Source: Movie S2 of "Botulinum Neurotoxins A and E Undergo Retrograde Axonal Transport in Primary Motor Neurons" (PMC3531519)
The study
The authors give fluorescent botulinum neurotoxins A and E, or their binding fragments (HCA and HCE), to cultured spinal cord motor neurons and follow binding, uptake and what happens to the toxins inside the cells.

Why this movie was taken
Primary mouse motor neurons were grown in a microfluidic chamber, which separates cell bodies from axon ends by narrow microgrooves. Fluorescent HCA (red) and a fluorescent antibody against the neurotrophin receptor p75NTR (green) were added only to the axonal side for 30 min at 37°C in resting medium, then washed off. Axons in the microgrooves were filmed by time-lapse microscopy. Both channels are merged in one panel; yellow means both signals at the same place. The axons themselves are not labelled. Cell bodies are out of view on the right. Frames are 3 s apart according to the caption (the general methods say 4 s), played at 5 per second. No clock or scale bar is visible in the frames supplied.

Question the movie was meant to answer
Do HCA and p75NTR signals move in the axons, in which direction, and are they together or separate?

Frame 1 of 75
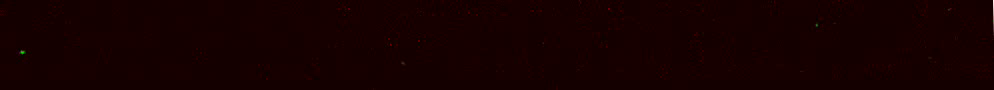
These are motor neuron axons threading microgrooves, with their tips to the left and their cell bodies beyond the right edge. Their microtubules, known to lie mostly plus-end toward the tip, serve as tracks: dynein hauls endosomes toward the soma and kinesins carry cargo outward. In other work, p75NTR with bound antibody is internalised at axon tips and sorted into Rab7-positive, roughly neutral signalling endosomes that dynein carries home. HCA, the binding part of toxin A, docks on gangliosides and on SV2, which synaptic vesicles expose when they fuse. Much of it enters recycling vesicles at the terminal, where whole toxin normally acts. The experiment asks whether some HCA instead boards long-range carriers, and whether p75NTR shares them.

Because both probes were given only on the axonal side, label inside the grooves most likely started there. At this moment a few discrete p75NTR puncta are present, the brightest near the distal end and a smaller one well toward the soma, consistent with packaging into sparse carriers. HCA is only faint speckle, hard to separate from background. The distal punctum is dominated by p75NTR; the pale patch at its edge is too small and compressed to show shared cargo. Neither movement nor internalisation can be judged from one frame.

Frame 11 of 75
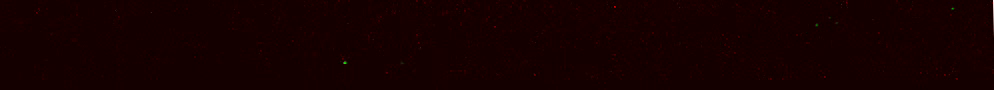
A p75NTR carrier is making a long retrograde run. The bright distal punctum moves steadily toward the cell bodies, covering about a third of the visible axon length in roughly 30 s at the caption's interval. Its steps vary about fivefold, from about 1% to nearly 5% of that length per frame, but it never visibly stops or reverses. Such directed travel rules out diffusion and fits microtubule transport, probably by dynein, with the uneven pace perhaps reflecting changes in engaged motors or local obstacles. It also makes it likely that this p75NTR is inside an endosome, which the first frame could not show.

The other p75NTR puncta, one in the mid-axon and others nearer the soma, barely move. They may be paused carriers, tethered organelles or label stuck to the surface, so transport here is a property of individual carriers rather than a bulk flow.

HCA remains flickering speckle, and no spot can be followed along an axon. The paler pixels in the moving carrier are mostly colourless compression residue, so it shows no convincing HCA.

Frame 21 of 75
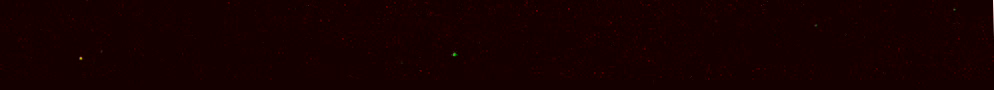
HCA now appears on a retrograde carrier, and p75NTR travels with it. A new punctum enters from the distal side and heads toward the cell bodies at a steady pace, advancing about 1.5 to 2.5% of the visible axon length per frame with both signals superimposed from the start. Shared travel makes a chance crossing unlikely and suggests that some HCA is sorted into the same endosomes as p75NTR, presumably hauled by dynein, although two tightly joined vesicles remain possible. In other work, SV2A, an HCA receptor, was found on signalling endosomes of motor neurons (PMC4739672), which would offer a route.

The earlier carrier still shows p75NTR without convincing HCA, so cargo content differs between carriers. It keeps moving somaward but averages only about a third of its former pace. It halts for a frame beside the faint mid-axon p75NTR punctum, moves on and leaves that punctum behind, so the two probably did not fuse, and by the end it has nearly stalled again. The stationary puncta nearer the soma hold position and fade, which may be bleaching or focus rather than loss of receptor.

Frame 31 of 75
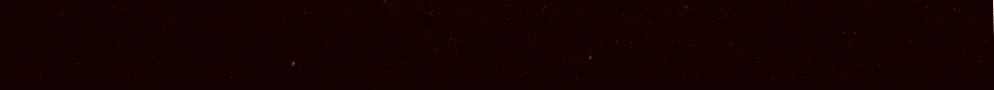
A p75NTR punctum that had been parked nearer the soma makes a clear distal run. It leaves its site, covers nearly 9% of the visible axon length away from the cell bodies in about 9 s, and stops again. It is seen at each step, moving up to 4% per frame, which matches the fast retrograde carriers, while the punctum closest to the soma stays put and only fades, so this is not drift. A plus-end motor such as kinesin probably moved it. Motor neuron signalling endosomes are reported to carry kinesin-1 heavy chains alongside their retrograde machinery (PMC12872394), so this organelle may simply have switched motors, though its cargo beyond p75NTR is unknown.

The carrier holding both HCA and p75NTR continues toward the cell bodies, covering about a fifth of the visible axon length. It runs, slows to a creep, then speeds up sharply. Both signals persist through these changes of pace, strengthening the case for one shared endosome over a chance crossing. Slowing and restarting probably reflects motors disengaging, opposing motors or a local obstacle.

The earlier p75NTR carrier nearly stalls, then resumes its retrograde run, dimmer and still without convincing HCA, so pausing does not mark the end of transport. Both carriers are fastest in the last stretch, so uneven frame timing may exaggerate that burst.

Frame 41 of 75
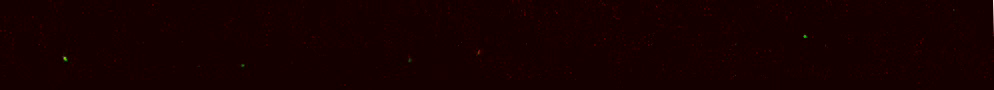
Retrograde traffic picks up: at least three new p75NTR carriers enter from the distal side while the two earlier ones keep heading somaward. The brightest newcomer also carries HCA, since the two signals overlap as it advances. It only creeps, covering about 6% of the visible axon length. Two p75NTR carriers overtake it at several times its pace, one crossing roughly 30% in about 15 s. They may be in neighbouring axons, so overtaking need not mean passing on one microtubule. HCA in them is not convincing.

The earlier HCA carrier advances another fifth of the axon, but its p75NTR signal weakens until HCA dominates. Bleaching or focus could explain this as well as sorting. The leading p75NTR carrier dims almost out of view, brightens, and runs on past the p75NTR punctum that had moved distally. It then slows sharply, from over 4% per frame to under 1%, in the stretch nearer the soma, close to where that punctum used to sit. Two organelles have thus stopped in about the same stretch, so dynein may meet a local obstacle or unloading site there.

Carriers differ in both cargo and speed, while every clear run in this interval points toward the soma.

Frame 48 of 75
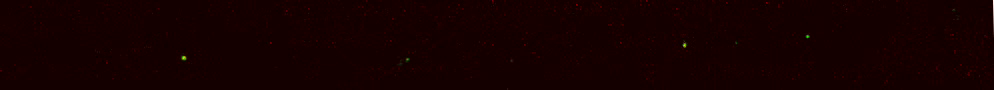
A fast p75NTR carrier catches up with the older carrier in which HCA had come to dominate. Both run toward the cell bodies, but the p75NTR carrier covers about 28% of the visible axon length against 21%, mostly in bursts of over 6% per frame. One frame before the last, the HCA carrier is still just ahead; in the current frame there is one brighter punctum with both signals. They probably share an axon, and may have met on one track or neighbouring microtubules. A single frame of coincidence cannot separate passing, tethering or fusion. It also warns that overlap alone need not mean the cargoes were sorted together at the terminal.

Stronger evidence for shared cargo comes from the bright distal carrier: it nearly halts, then resumes its somaward run, with HCA and p75NTR overlapping throughout. This probably reflects brief motor disengagement or an obstacle. The p75NTR carrier ahead of it also slows and restarts.

The formerly leading p75NTR carrier is now parked nearer the soma, moving only about 0.2% over the whole interval after a run across most of the visible axon. Parked puncta therefore include carriers that arrived by fast transport, not only label stuck in place.

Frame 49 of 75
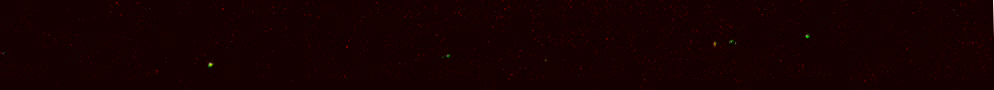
The two carriers that coincided in the previous frame have separated, which favours passing over stable fusion. The p75NTR carrier now leads toward the cell bodies and the HCA-dominated one trails it. Over this one frame the p75NTR carrier advanced about 5% of the visible axon length and the other about 3%, in keeping with its earlier catching up. The trailing punctum still holds p75NTR of its own, so two carriers fit better than one whose signals were pulled apart. The leader is now next to the faint p75NTR punctum that had run distally and parked here, and the two are hard to tell apart.

The bright distal carrier steps about 3% somaward with HCA and p75NTR still overlapping, and the p75NTR carrier ahead of it moves about 4%. The parked former leader and the punctum nearest the soma do not shift, so this is transport rather than stage drift. Dynein probably drives each carrier independently, at its own pace.

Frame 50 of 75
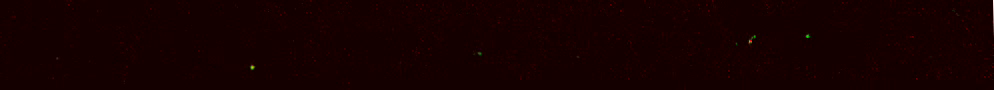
The two carriers that had just separated draw close again, because the trailing HCA-dominated one is now the faster. It advances just under 4% of the visible axon length toward the cell bodies, while the p75NTR carrier covers about 2%, leaving only a small gap. Their order of speed has reversed within one frame, so the previous lead reflects momentary pace, probably set by engaged motors or crowding, rather than a lasting difference between carriers. They remain slightly offset across the axon, which fits neighbouring microtubules. A tether is possible, but the faint signal between them is too small to show one.

Both have now moved past the faint parked p75NTR punctum that the leader had met, which stays in place as a separate spot. This resolves the earlier ambiguity and argues against a lasting merger with it.

The bright distal carrier runs about 4% somaward with HCA and p75NTR still overlapping, adding to the evidence for shared cargo, and the p75NTR carrier ahead advances about 3%. The punctum nearest the soma remains parked.

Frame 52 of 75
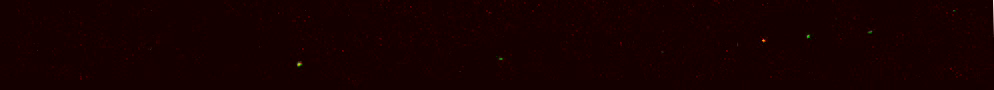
The paired carriers part decisively, which argues against the tether considered earlier. The p75NTR carrier speeds up to a steady somaward run of nearly 6% of the visible axon length per frame, more than twice its last step. The HCA-dominated carrier advances just over 1%, then essentially stops. Their lead has thus changed again, as expected if each is driven by its own motors, probably dynein, and the slower one has stalled or met an obstacle. While alone, the HCA carrier shows clear p75NTR overlap, so it probably contains some p75NTR of its own rather than borrowing signal from its neighbour.

The fast carrier runs alongside the former leading p75NTR carrier, still parked nearer the soma, and emerges beyond it. Its equal strides favour passing over a swap of identities. Whatever holds the parked carrier therefore does not block every carrier.

The bright distal carrier continues somaward at just over 2% per frame, HCA and p75NTR still together. The p75NTR carrier ahead of it pauses for one frame, then resumes. A very faint p75NTR carrier has entered behind them and runs somaward at about 4 to 5% per frame.

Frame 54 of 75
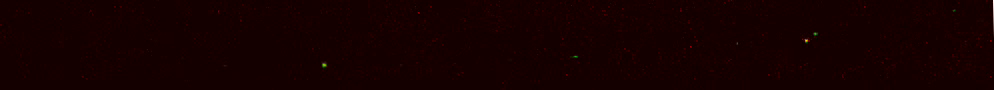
The HCA-dominated carrier ends its stall and resumes its retrograde run, advancing about 2.5% and then 2% of the visible axon length per frame, so the stop was a pause, probably reversed when dynein re-engaged or an obstacle was cleared. It closes on the former leading p75NTR carrier, parked ahead, but remains distinct, slightly to one side. HCA and p75NTR overlap strongly in the carrier before the two meet, which strengthens the case that it holds its own p75NTR.

The parked p75NTR carrier edges somaward by under 1%, too little to call a restart. The fast p75NTR carrier takes one slower step of about 3.5%, then is no longer visible. It was still short of the edge of view and on a different line from the punctum nearest the soma, so loss of focus is likelier than merger.

The p75NTR carrier running ahead of the distal carrier accelerates from 3% to over 4% per frame, while the distal HCA/p75NTR carrier slows to between 1 and 1.5%, its signals still together.

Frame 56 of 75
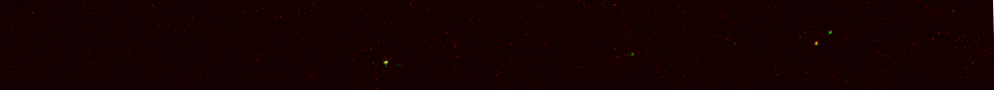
The former leading p75NTR carrier, parked for about 36 s, now creeps toward the cell bodies, advancing between 0.6 and 0.9% of the visible axon length in each frame. With the earlier small shift, these same-direction steps suggest a restart. The punctum nearest the soma stays fixed, so this is not stage drift. Since this organelle arrived by a fast retrograde run, it was a paused carrier rather than a permanently anchored one, and dynein has probably re-engaged.

The HCA-dominated carrier slows to about 0.5% per frame and falls slightly behind it, so the two stay separate. Its p75NTR dims for one frame and then partly returns, too briefly to mean loss of receptor.

The distal carrier jumps from under 2% to about 4.5% per frame with HCA and p75NTR still together, again supporting shared cargo. The p75NTR carrier ahead also quickens, from just over 2% to 3.5%, so uneven frame timing may contribute. The very faint p75NTR carrier that entered later is catching up with the distal one, at about 6 to 9% per frame, and is now just behind it. Close by, ahead of the distal carrier, the stationary mid-axon p75NTR spot is faintly visible again.

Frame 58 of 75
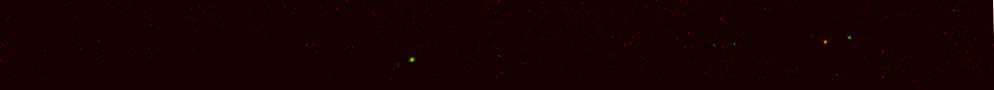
The distal carrier holding HCA and p75NTR stops after one more somaward step of about 2.5% of the visible axon length. Its two signals overlap at the stop just as they did during the run, as expected for shared cargo, although two tightly joined vesicles remain possible. The very faint p75NTR carrier that had been catching up has overtaken it and runs on somaward at about 6% per frame, leaving the stopped carrier behind. Neighbouring tracks, or different motors on each organelle, would allow this.

The HCA-dominated carrier also halts, after advancing under 1%. The restarted p75NTR carrier ahead of it keeps creeping at about 1% per frame, so the gap widens and uneven frame timing cannot explain the stops. Local obstacles or brief loss of dynein engagement are likelier.

The mid-axon p75NTR carrier speeds to about 5.5%, then slows to under 3% as it nears the faint p75NTR spot parked after its distal run; the two remain separate. The punctum nearest the soma stays fixed.

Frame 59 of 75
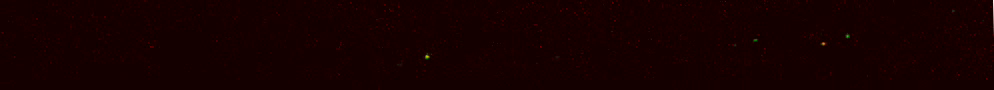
The distal carrier resumes its retrograde run after only a brief pause, advancing about 1.6% of the visible axon length with HCA and p75NTR still closely overlapping. Shared cargo has now persisted through run, stop and restart, as expected if dynein had only briefly disengaged or met a small obstacle. The faint p75NTR spot just behind it is the stationary mid-axon punctum, at nearly the place it held at the start. The very faint carrier that overtook is now well ahead, still gaining about 6% per frame, so fast and paused carriers coexist in this stretch.

The mid-axon p75NTR carrier probably passes the faint stationary p75NTR spot farther along, stepping about 4% toward the cell bodies and leaving that spot where it was. Two spots each moving 2% would look similar, but the faint one's earlier immobility favours passing.

The p75NTR organelle that had been creeping stops advancing, and the HCA-dominated carrier behind it stays halted. Their tiny distal shifts match each other and are too small to call reversal.

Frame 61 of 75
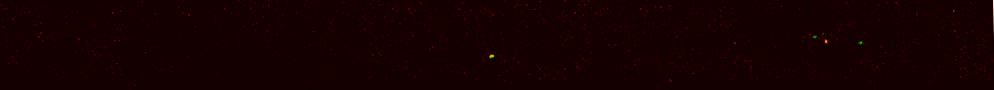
The distal carrier holding HCA and p75NTR regains speed, confirming that its halt was only a pause. It advances almost 4% and then just under 3% of the visible axon length per frame toward the cell bodies. Its two signals remain joined while their relative strength and slight offset change, so the shifting balance probably reflects imaging of a small moving organelle rather than cargo exchange.

The mid-axon p75NTR carrier does the opposite in pace, stepping about 2% and then 4%, so uneven frame timing cannot explain both. The faint stationary p75NTR spot stays behind it, which supports passing. This carrier now sits just behind the stalled HCA-dominated one, still distinct and slightly to one side; whether they pass or interact is not yet visible.

The p75NTR organelle ahead creeps somaward again, by about 1% and then under 0.5%, while the punctum nearest the soma stays fixed. Dynein engagement or local obstacles probably differ from one carrier to the next.

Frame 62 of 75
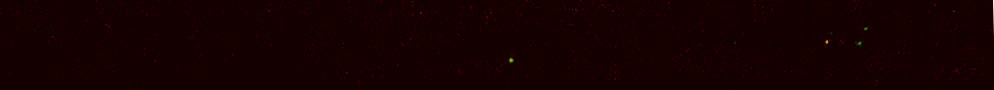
The mid-axon p75NTR carrier probably passes both the stalled HCA-dominated carrier and the p75NTR organelle ahead of it. It is no longer behind them, and a similar p75NTR spot now lies just beyond, to one side. That implies one step of about 5% of the visible axon length, close to its earlier fastest stride, and the sideways offset suggests a neighbouring microtubule or axon. The link is not certain: the HCA-dominated carrier, still halted, shows more p75NTR overlap, so the p75NTR carrier could instead be coinciding with it while the new spot came into focus.

The p75NTR organelle ahead stops creeping; its tiny distal shift is too small to call reversal. The distal carrier slows to about 2%, with HCA weaker but still inside the p75NTR signal, within its earlier fluctuations. The spot nearest the soma stays fixed, so stalled and moving carriers still coexist, as expected if dynein engagement or local obstacles act on each separately.

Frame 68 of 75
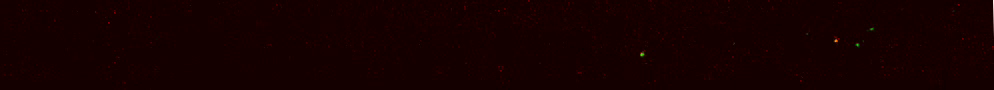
The carrier holding both HCA and p75NTR keeps running toward the cell bodies, covering about 13% of the visible axon length. Its steps shrink from about 3% to 1% per frame, then recover to nearly 3%. The two signals stay overlapping or touching while their balance fluctuates, again favouring shared cargo. Dynein probably drives the whole run, with the slow phase reflecting fewer engaged motors or local resistance.

The p75NTR spot that appeared beyond the stalled pair advances another 1.4% and stops. No p75NTR carrier re-emerges from the HCA-dominated one, which strengthens the passing interpretation. It then slips back distally by just under 1%. Because the HCA-dominated carrier creeps somaward by a similar amount over the interval, drift cannot explain this. Kinesin may briefly have won against dynein, or a strained attachment relaxed; it is a short backstep, not sustained anterograde transport.

The neighbouring p75NTR organelle and the faint spot nearest the soma remain parked.

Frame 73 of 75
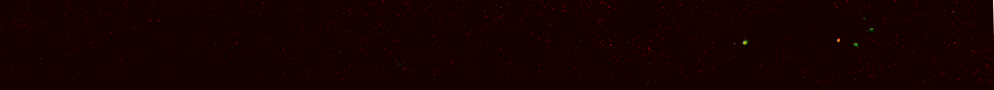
The carrier holding both HCA and p75NTR keeps running toward the cell bodies, covering about 10% of the visible axon length. It takes two steps of about 3%, nearly stalls at 0.5%, then rebuilds to about 2.5%. HCA and p75NTR overlap within about their own blur throughout, whether it runs or nearly stops, again favouring one endosome. In the last step it passes the faint stationary p75NTR spot, which stays behind on almost the same line. Dynein probably drove it around or past an organelle in the same axon, without lasting merger.

The HCA-dominated carrier remains essentially stalled. The p75NTR organelle just ahead slips distally by about 0.6%, then recovers most of that, while the spot beyond it stays fixed. This suggests brief opposition between motors or recoil on a tether, not anterograde transport.

A very faint p75NTR spot that had sat just behind the stalled carriers accelerates somaward past the HCA-dominated one, in steps of about 0.6, 1.6 and 3% of the visible axon length. It ends near the parked spots, offset to one side, so a halt of one organelle does not close the way to others.

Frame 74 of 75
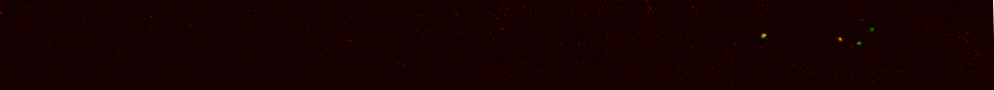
The carrier holding both HCA and p75NTR continues its retrograde run, advancing about 2% of the visible axon length, a little slower than its last step. The faint p75NTR spot it passed stays where it was and the gap widens, confirming passage without merger. The carrier also shifts sideways, probably following a bend in the axon or changing microtubule tracks, since its neighbours show no matching shift. HCA and p75NTR still overlap, with an offset of less than the blur of either spot, so it does not show cargo separating, nor does it exclude two joined vesicles.

The HCA-dominated carrier and the p75NTR organelle just ahead edge somaward by under 0.5%, too little to call a restart. The spot beyond them stays parked. The very faint p75NTR spot that had just accelerated past the HCA-dominated carrier stops beside this group, so it too has now halted in the stretch where the others are held up.

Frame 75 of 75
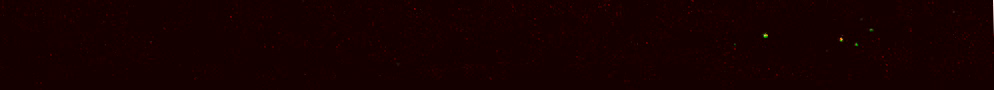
The carrier holding both HCA and p75NTR nearly stops, advancing only about 0.1% of the visible axon length after its 2% step. As this is the last frame, it cannot be told from its earlier brief pauses, which probably came from dynein disengaging or a local obstacle. Its p75NTR stays strong while HCA is weaker within the same spot, as in earlier fluctuations, so this is no evidence of unloading.

The stalled HCA-dominated carrier barely moves, and its p75NTR now overlaps HCA closely. This supports mixed cargo there too. The p75NTR organelle just ahead slips distally by about 0.3%, no more than its usual jitter, and the spot beyond stays parked.

Overall, nearly all sustained runs in this movie head toward the cell bodies; the exception is the one p75NTR organelle that ran distally early on and stopped. Some carriers hold p75NTR without convincing HCA, while HCA that could be tracked travelled with p75NTR. Some HCA therefore probably enters the p75NTR retrograde route, although the movie does not identify the endosome or motor, nor prove that one membrane encloses both.

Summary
Motor neurons take up surface receptors and ligands at axon tips, and some enter endosomes that motors, probably dynein, carry along microtubules to the cell body. Both probes were given only to the axonal side, so the label in the grooves probably began there. At the caption's 3 s interval, a p75NTR carrier without convincing HCA ran somaward for about 120 s, with pauses, then parked nearer the soma until about 156 s and crept on. By 60 s a carrier holding both signals had entered distally; HCA later came to dominate it. At about 66–75 s a parked p75NTR punctum ran distally over nearly 9% of the visible axon length and stopped. By 120 s traffic had risen, with fast p75NTR carriers overtaking slower ones. At about 141 s a p75NTR carrier coincided with the HCA-dominated one, then separated from it. The brightest HCA/p75NTR carrier crossed nearly 60% of the visible axon length between 141 and 222 s, pausing and restarting with its signals together; a very faint p75NTR carrier overtook it at about 168 s. The HCA-dominated carrier slowed after about 160 s and only crept from about 168 s. Each carrier thus started and stopped independently.

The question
Both signals move, and nearly all sustained runs go toward the cell bodies. The exception is one p75NTR organelle that ran distally in frames 23–26 as fast as the retrograde carriers. HCA and p75NTR travel together in at least two carriers. The best evidence is the bright carrier in frames 48–75, whose signals stayed superimposed through its halt and restart at frames 58–59; in both carriers the offset between signals was no larger at high speed. Other p75NTR carriers lack convincing HCA (for example in frames 1–41 and 48–54). I saw no sustained HCA-only run. The movie answers direction clearly, but sharing only partly: few carriers are visible, dim HCA could be missed, and overlap cannot prove one membrane or identify the endosome or motor. SV2A has been found on motor neuron signalling endosomes (PMC4739672), while in other neurons HCA is also reported in retrograde autophagosomes (PMC4726273), so either identity is possible.

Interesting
1. Carriers stop in one stretch nearer the soma. A p75NTR punctum is parked there until it leaves distally (frames 1–23), the first p75NTR carrier halts almost at the same site (frames 41–53), the HCA-dominated carrier slows there (frames 54–75), and another p75NTR carrier stops slightly farther on (frames 63–75). Yet one fast p75NTR carrier runs straight through (frames 50–53), so it is no absolute block. A branch, mitochondrion or groove feature could favour pausing. Fairly sure of the clustering, unsure of the cause, since several axons may share the groove. Test: label axons, microtubules and mitochondria, and map pauses over many grooves.

2. The HCA-to-p75NTR balance falls into distinct levels: no convincing HCA in most carriers, a moderate share in the bright one, and HCA dominating in another. This could reflect different uptake routes or sorting times. Moderate confidence that the carriers differ, low for the cause, because only two carry HCA and bleaching and focus alter the balance. Test: simultaneous two-channel imaging with swapped dyes, plus Rab5, Rab7, LC3 and SV2 markers.

3. Carriers meet and part without lasting merger (frames 48–52, 56–57, 73–74). They may use separate microtubules or be poorly fusion-competent. Fairly sure of passing, unsure that the membranes touched. Test: super-resolution live imaging or correlative electron microscopy, and a content-mixing assay.

4. One p75NTR organelle reversed the usual direction (frames 23–26). Signalling endosomes are reported to carry kinesins, with Rab7 phosphorylation affecting direction (PMC12872394), so a motor switch is plausible. Sure of the run, unsure what the organelle is. Test: co-image Rab7, kinesin-1 and p75NTR while perturbing kinesin.

